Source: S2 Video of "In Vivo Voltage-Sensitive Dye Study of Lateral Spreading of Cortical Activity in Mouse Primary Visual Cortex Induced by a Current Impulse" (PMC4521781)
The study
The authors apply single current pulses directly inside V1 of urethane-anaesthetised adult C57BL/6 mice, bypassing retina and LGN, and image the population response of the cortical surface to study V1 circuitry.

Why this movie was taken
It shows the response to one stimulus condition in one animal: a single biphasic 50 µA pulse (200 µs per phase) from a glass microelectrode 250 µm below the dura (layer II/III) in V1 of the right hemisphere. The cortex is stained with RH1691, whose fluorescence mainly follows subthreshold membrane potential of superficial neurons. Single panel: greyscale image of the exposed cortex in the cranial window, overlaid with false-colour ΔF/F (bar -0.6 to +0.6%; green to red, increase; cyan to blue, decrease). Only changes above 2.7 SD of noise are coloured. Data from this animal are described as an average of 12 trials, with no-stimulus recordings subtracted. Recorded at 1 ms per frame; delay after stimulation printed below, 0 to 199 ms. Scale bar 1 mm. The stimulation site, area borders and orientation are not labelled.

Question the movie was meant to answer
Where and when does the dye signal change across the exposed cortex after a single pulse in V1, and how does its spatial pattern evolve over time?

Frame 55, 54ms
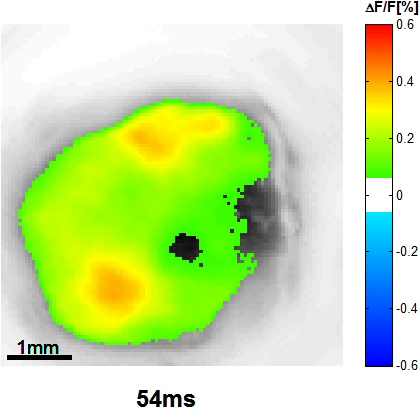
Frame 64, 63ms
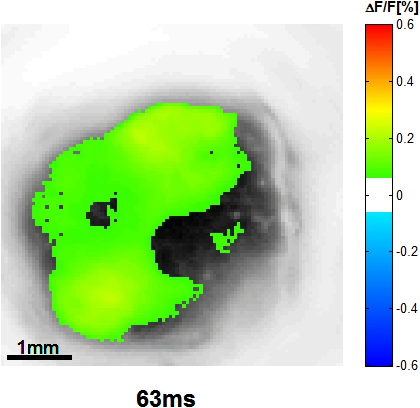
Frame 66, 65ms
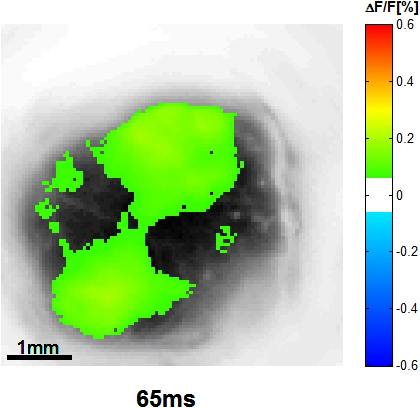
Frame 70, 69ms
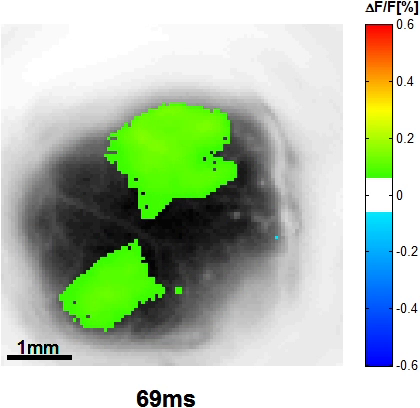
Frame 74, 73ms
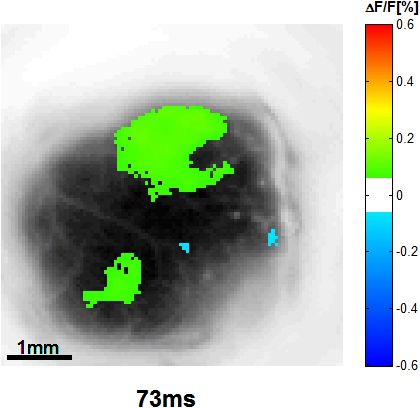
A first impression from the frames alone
Holes in the depolarisation later become the seeds of the suppression, with a similar lag at each site. Frames: the patch that drops out at 53-54 ms is where the fixed negative focus appears at 72 ms, about 19 ms later. The marginal flank goes quiet at about 51 ms and turns negative at 69 ms. The island near the first site is lost at 68 ms and its hole fills by about 88 ms. The second quiet spot, opening at 62 ms in late-recruited cortex, is close to where a separate negative island appears at 88 ms. The notes did not make that last link. The smaller population is gone by 78 ms and undershoots at about 101 ms. The lags are therefore roughly 18-27 ms although peaks and recruitment times differ widely. Inference: most sites fall through zero at a similar slope, so a shared decline in drive or widespread inhibition may be added to local excitation, and the map of excitation ending would predict the map of suppression onset. Two thresholds on one smooth fall would give some lag anyway; the informative part is that it is so similar between sites. The weakly driven far margin and the last-active wedge do not fit.

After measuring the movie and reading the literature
Where excitation ends first, suppression starts first
After one electrical pulse in mouse visual cortex, the patches that stop being excited first tend to drop below baseline first about 26 ms later, but the link is weak inside primary visual cortex itself and is largely what any orderly rise, fall and undershoot would produce.

Single trials, raw S2 traces and selective blockers were not available, so cause cannot be settled. The strongest result against the finding is inside V1: there the end of depolarisation predicts undershoot onset only weakly (rho 0.34, 498 pixels), recruitment time does better (-0.62), and a single common onset time fits better than a fixed lag (SD 3.5 vs 4.7 ms).

A single pulse depolarises most of the exposed cortex within about 45 ms; the signal then falls and ends slightly below baseline. All four named holes in the depolarised sheet later turned negative. The anterior V1 hole at 53 ms and the negative focus at 73 ms share a centre to about a pixel. More formally, 3 of 7 minima of the offset map recur in the negative-onset map within two pixels, more than chance, but 3 of 7 have no match within four, and maxima do not match above chance. Over 2978 interior pixels the two times correlate at 0.80, above every rotated or flipped map (maximum 0.63), with median lag 26 ms and 5-95% range 20-36. The relation is therefore mostly a difference between areas.

Much of this is expected. Two thresholds on one orderly fall must be ordered, and a pair of thresholds both above zero gives rho 0.74 with the same lag spread, about 5 ms. The reader's reason, similar slopes, is wrong: slopes differ about tenfold and slow-tailing sites lag slightly less, 24 against 29 ms. A shared later pull-down would explain that; it is inferred.

In other recordings the direction repeats. S3 control gives 0.62-0.76 against a null maximum near 0.55, but at matched ±0.06 thresholds only 756 of 4688 pixels qualify, rho is 0.51, and a common time fits better. S1 at 25 µA gives 0.67-0.78 in 310 pixels near noise. S1 at 50 µA has no undershoot by 139 ms. An anterior seed appears in S1 50 µA but not in S3 control. Gabazine nearly abolishes late negativity in the one animal shown.

The source paper maps this animal's falling phase, shows V1 falling together, reports the undershoot in 7 of 17 animals and credits GABA-A for the fast fall. None of its figures plots undershoot onset. What remains new is a modest between-area ordering in one averaged recording, a new case of a known sequence.

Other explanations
1. Two thresholds on one orderly waveform (65%, overlaps the best explanation). For: the +0.18 to +0.06 pair already gives rho 0.74 with the same lag SD, 5.2 vs 5.0 ms. Against being the whole story: lag falls rather than rises with tail length (rho -0.36).
2. A network-wide event such as an evoked Down state under urethane, at nearly one time within each area (25%). For: common time beats fixed lag inside V1 and in S3 control at ±0.06; late level fairly uniform. Against: over the whole window onset spans 79-105 ms and follows offset with slope 0.92. Down-state involvement itself is untested.
3. Targeted inhibition that starts suppression at seed sites and spreads (10%). For: anterior V1 goes negative among the first. Against: the anterior seed is not seen in S3 control; dye traces cannot separate fading excitation from active inhibition.
4. Artefact of vessels, window edge or display (10%). For: rim pixels have odd lags; map matching tolerates a 2 px shift. Against: foci survive a 5-pixel erosion; grey level vs offset rho -0.24, vs negative onset -0.13; the largest frame-to-frame change, 4.4 grey levels, gives no sign of a splice.

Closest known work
Nearest: PMC4521781 (source, opened). Same: this animal's falling-phase map, the undershoot, GABA-A dependence. Left as new: the pixelwise comparison of offset with undershoot onset, in one averaged recording.
PMC4751260 (same group, opened by keyword passages): same preparation, rising latencies and transmission to other areas; the passages showed nothing on undershoot onset.
PMC12833007 (opened by keyword passages): stimulation of mouse visual cortex slices with dye, on interphase delay; no undershoot map in the passages.
PMC3733618 (opened by keyword passages): urethane, rat visual cortex dye waves; the one passage returned says nothing on termination.
PMC10135083 (search listing only, not opened): single pulses in primate M1 give excitation then inhibition up to 150 ms in spikes.
Seven searches returned no paper, by title or opening, that maps the two crossing times against each other; this is a limited search.

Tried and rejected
Equal slopes: rejected. Exponential decay to each pixel's late level with one time constant: residual SD 7.0 vs 5.4 ms for fixed lag, though rank prediction rises slightly, 0.84 vs 0.80. Lag specially constant across zero: rejected in absolute terms. Fixed lag inside V1: rejected. Anterior V1 as a general seed: 1 of 2 other recordings. Matching of map maxima: not above chance. Vessel pattern: weak.

